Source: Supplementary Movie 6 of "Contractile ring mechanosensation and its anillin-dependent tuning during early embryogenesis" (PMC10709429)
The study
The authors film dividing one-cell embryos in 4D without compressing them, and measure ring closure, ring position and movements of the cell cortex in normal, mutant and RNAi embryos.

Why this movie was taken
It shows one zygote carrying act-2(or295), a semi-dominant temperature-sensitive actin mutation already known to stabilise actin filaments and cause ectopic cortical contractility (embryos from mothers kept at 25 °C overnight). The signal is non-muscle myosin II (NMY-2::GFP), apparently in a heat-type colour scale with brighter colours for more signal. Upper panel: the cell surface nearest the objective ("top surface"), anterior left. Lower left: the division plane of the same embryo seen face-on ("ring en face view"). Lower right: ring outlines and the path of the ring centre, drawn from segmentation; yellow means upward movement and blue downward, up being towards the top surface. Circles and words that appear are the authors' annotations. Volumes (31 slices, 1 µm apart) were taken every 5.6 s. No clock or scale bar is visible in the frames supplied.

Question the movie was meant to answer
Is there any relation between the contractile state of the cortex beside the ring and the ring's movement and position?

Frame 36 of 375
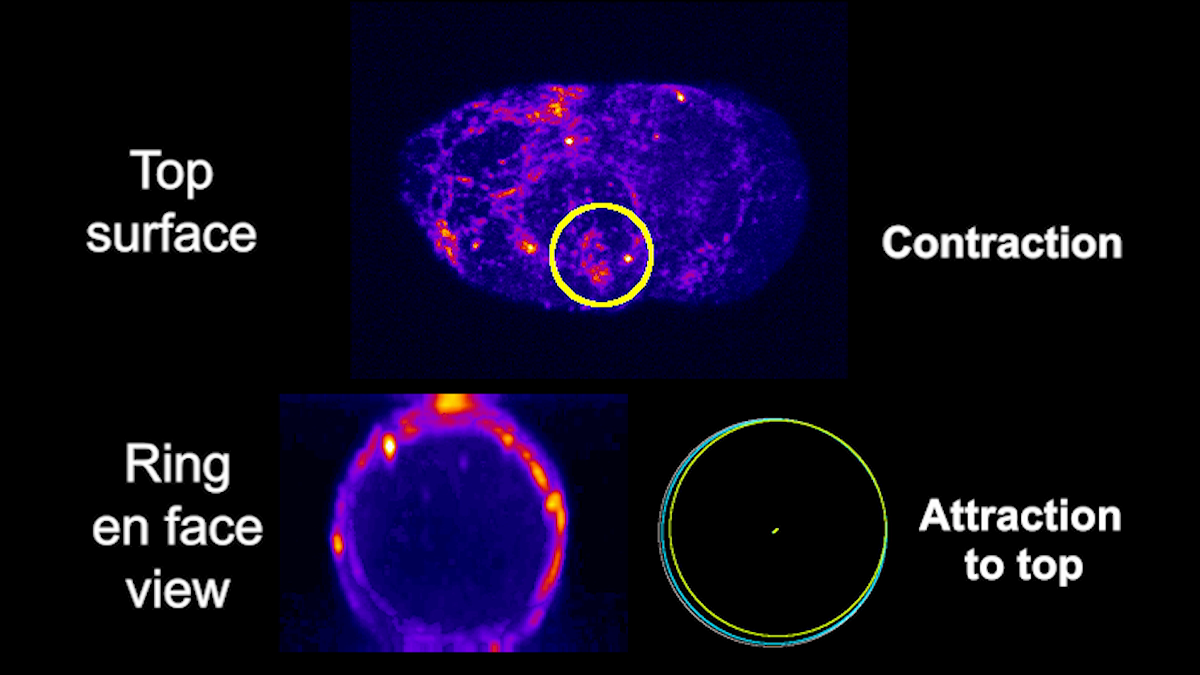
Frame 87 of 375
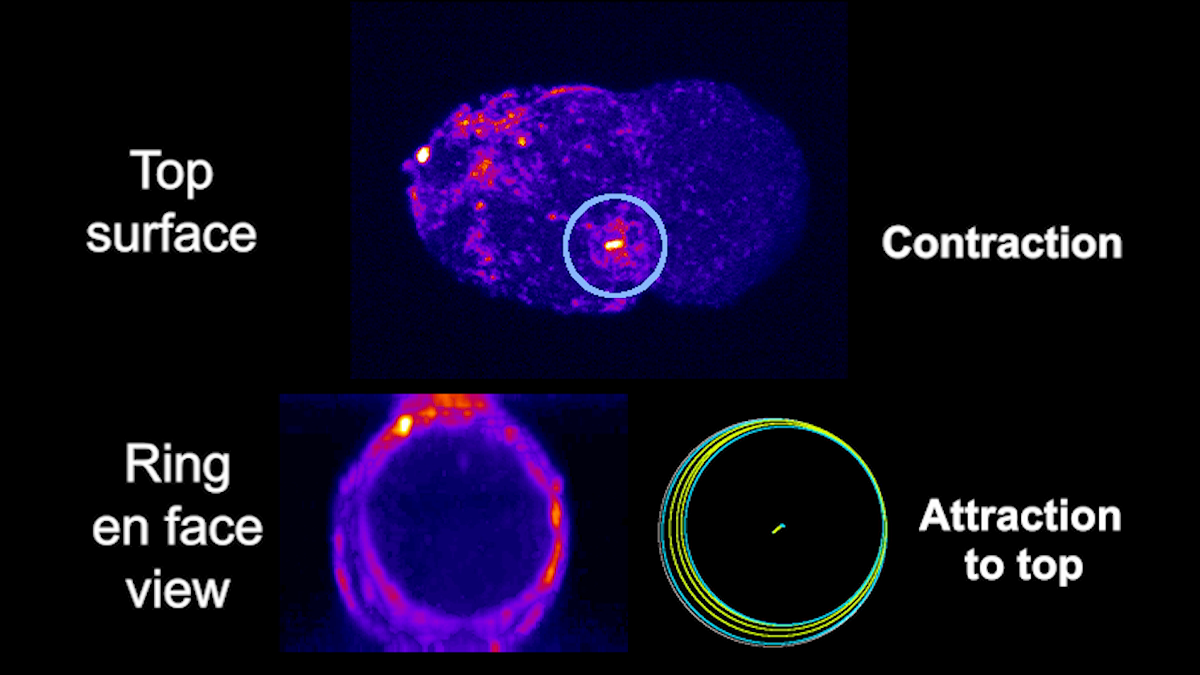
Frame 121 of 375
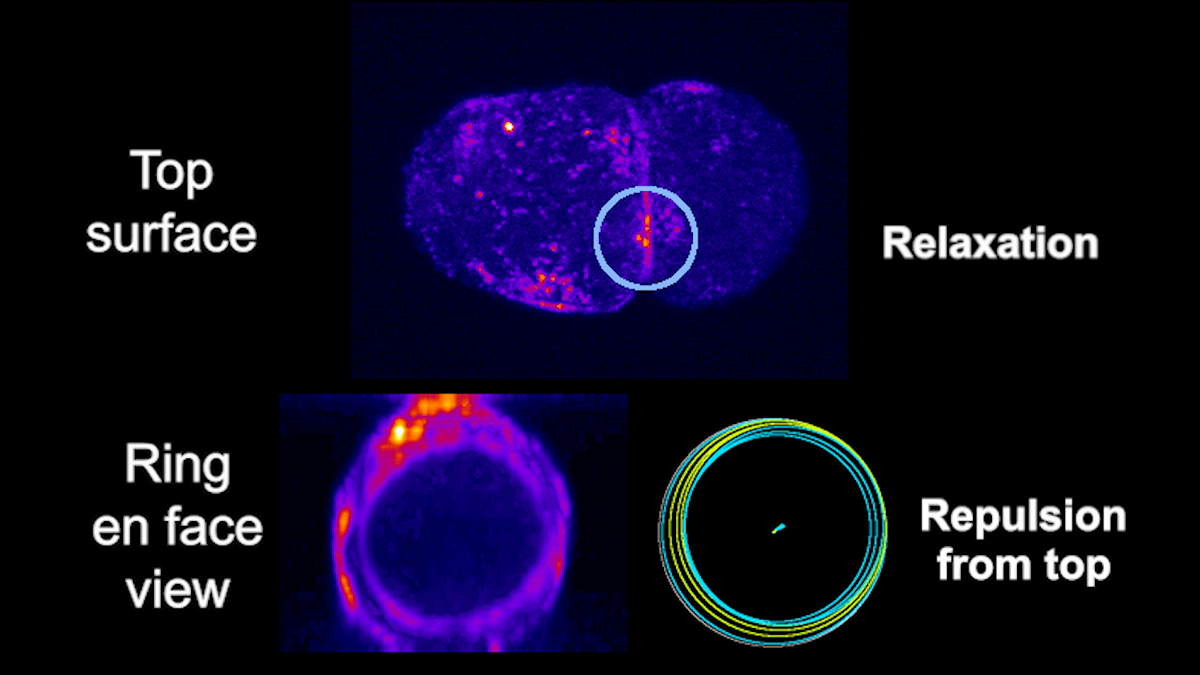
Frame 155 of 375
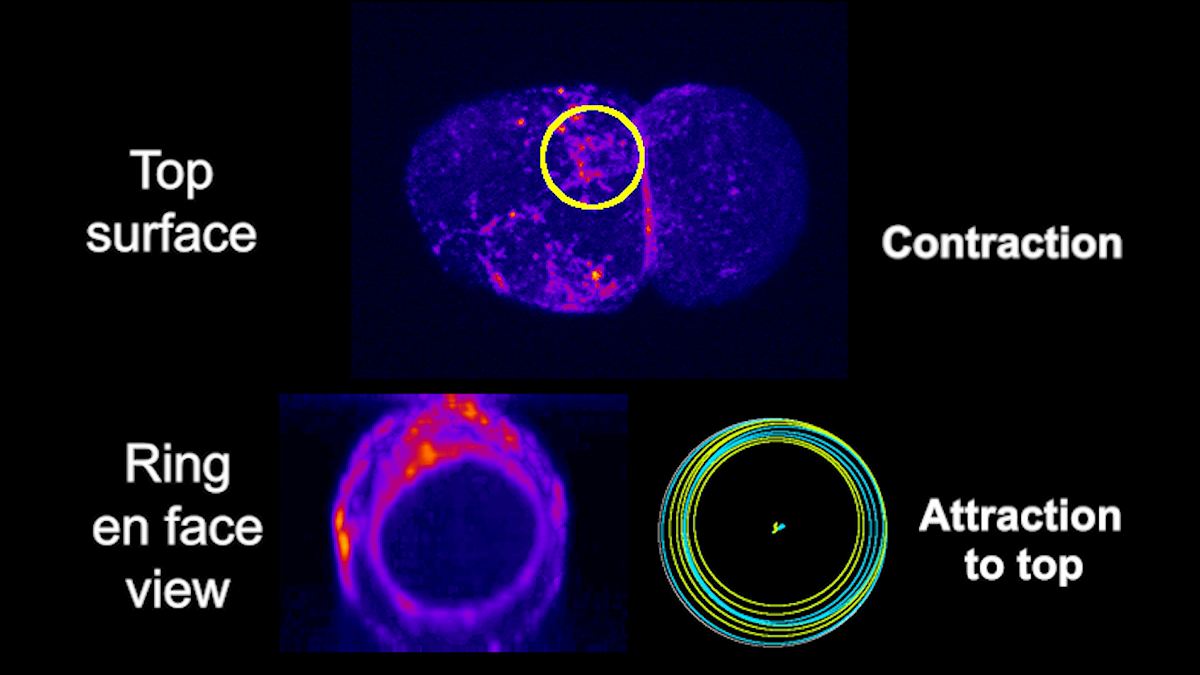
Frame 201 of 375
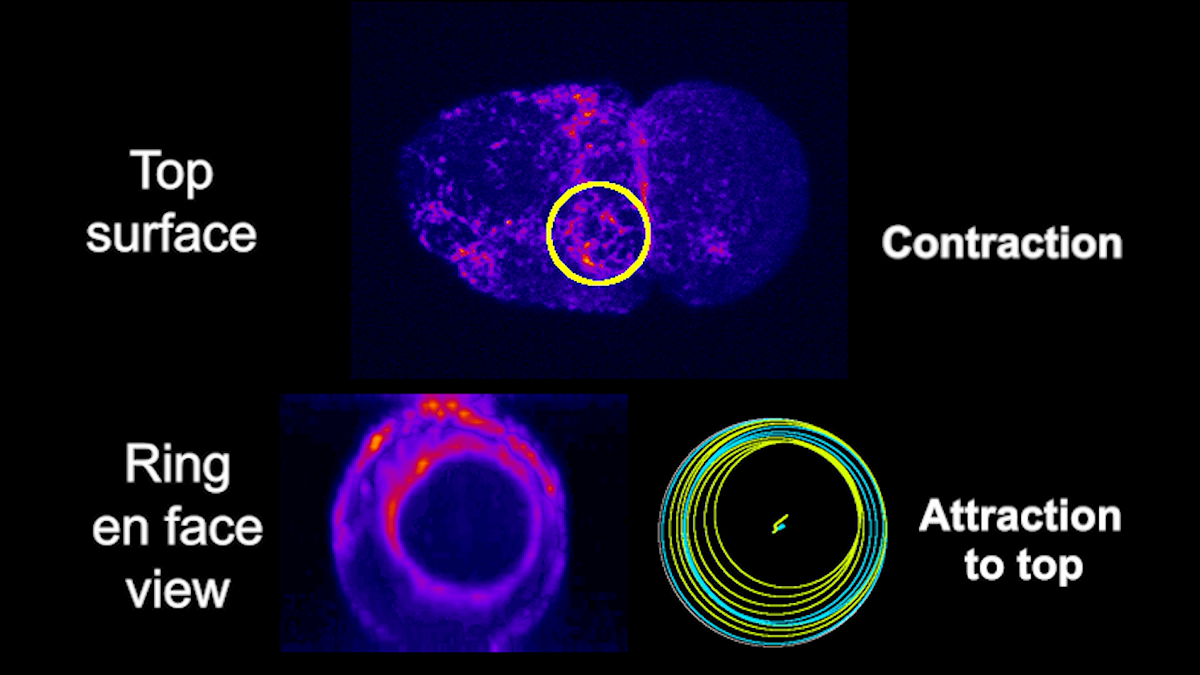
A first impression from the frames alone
The ring moves towards the surface while neighbouring cortex contracts and turns back when it relaxes, over repeated cycles. Seen: NMY-2 patches beside the furrow condense about 36-87 and 195-240 and fade about 93-133 and 246-291. The drawn ring centre climbs, falls, climbs, falls and climbs again, giving a folded path instead of one off-centre excursion. Each climb is mainly the deep side closing while the top edge is held. Inference: the cortex outside the ring acts as a changeable load, so ring position reports tension in the neighbouring cortex as well as the ring's own pull. Timing is imperfect, and this is one embryo with patches chosen by the authors.

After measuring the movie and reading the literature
Dividing ring drifts as neighbouring cell surface contracts
In one mutant worm egg the closing division ring, as drawn by the authors, drifts towards a surface patch while it contracts and back when it relaxes; the authors already report this, and the ring visible in their own image follows the pattern less closely than the drawing does.

In act-2(or295) zygotes the cortex contracts where it should not, and the movie asks whether this moves the division ring. The answer from this one embryo is mixed. By the authors' drawing, 19 of 20 volumes move in the direction their label predicts. By the ring opening visible beside the drawing, only 12 of 20 do, and a fixed strip of myosin predicts direction in 11 of 18 intervals, no better than a posterior control strip. The tests that would show cause, cutting a contracting patch or measuring tension, cannot be run here.

What is seen is real in outline. The drawn centre climbs, falls, climbs, falls and climbs by 7, 3, 21, 19 and 7% of the starting radius; at a 5% threshold two of four reversals survive. The one comparable control makes a single excursion. In the large climb the bottom edge moves 52 pixels and the top edge 4; in the large fall the top edge moves 49 and the bottom 6.5. The top edge is the better readout: it descends about 1 pixel in the volume after the strip brightens and about 6 after it dims, on both drawing and image, from 6 and 10 intervals. Embryo drift is too small to explain this. Correlations run the expected way but are weak statistically, with many combinations tried.

One technical problem emerged. The drawn ring matches the image just before the second reversal, but at v13-v16, about frames 223-290, it is displaced by up to 21 pixels sideways and 18 vertically. The opening turns back at v12-v13, when the fixed strip also begins to dim, so the drawing and label are late rather than the ring early. Segmentation attracted by bright myosin, or differently processed data, are possible reasons (inference; Methods).

The best explanation, about 65%, is that contracting cortex resists being drawn in, holding the near edge while the far edge compensates. That is the paper's own conclusion. It cites this movie, shows this embryo in Fig. 6c-e, analyses 9 contractions and 11 relaxations in Fig. 6f-h, and supports the flow step with Fig. 5 and beads. Cuts beside the ring do not change closure rate in C. elegans, while relaxing the poles speeds furrowing in MDCK cells. That ring position reports tension remains untested.

The finding is already in the source paper. Only the mismatch between drawing and image is unreported in what I read, and it looks technical.

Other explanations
1. The drawing overstates the pattern. Seen at 4 of 22 volumes (v13-v16), and label agreement falls from 19 of 20 to 12 of 20 on the image. Against it as a full account: the opening also reverses, and its top edge follows strip dimming. About 85% that the drawing is inaccurate, or made from differently processed data (Methods), in that stretch; about 15% that no real coupling exists in this embryo. My early fits (v1-v3, v8) are less reliable, so part of the disagreement may be mine.
2. Bright myosin thickens the top wall and displaces the opening without moving the ring. Inference, not tested; about 25% as a contributor at v13-v15.
3. Common cause: bursts of actomyosin activity act on ring and cortex together, with no mechanical load. For: both brighten around v13-v15. Against: bead experiment and ring-dependent flow in the paper. About 20%.
4. Drift, focus or bleaching. Drift tested and small. The posterior strip falls slowly (27.8 to 20.6) and cannot give cycles. Under 5%.
5. Selection. The circles jump between patches (v7 to v8, v10 to v11, v18 to v19). A fixed strip still cycles, but agrees with the labels in only 14 of 20 volumes, so selection helps the authors' match.

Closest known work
PMC10709429 (opened; source, nearest): same embryo and claim, with 9 contraction and 11 relaxation events. Left as new: nothing biological, only the drawing-versus-image mismatch.
PMC6063732 (opened, passages): C. elegans zygote; cuts beside the ring did not speed closure (0.18 +/- 0.03 after cutting, 0.22 +/- 0.05 um/s control). Whole-ring rate, not position.
PMC8654997 (opened, passages): optogenetic relaxation of both poles in MDCK cells speeds furrowing; of one pole gives shape oscillation. Same principle, different cell and region.
PMC12013513 (opened, passages): anillin and unilateral furrowing in the zygote; found flow and compression stronger at the leading than the lagging cortex. No act-2 result found in the passages read.
PMC6803361 (not opened, abstract only): flow under compression.

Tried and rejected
A constant time offset between drawing and image: shifts of -1, 1, 2, 3 volumes score 0.330, 0.314, 0.260, 0.274 against 0.345 for none. A first threshold segmentation leaked at v0-v2 and v8 and was replaced by circle fits; v1-v3 and v8 remain less reliable (inliers 0.60-0.76). My first reading, that the image ring reversed before myosin fell, was dropped: the fixed strip falls at the same step. Far-anterior, posterior and whole-embryo regions gave no significant coupling.

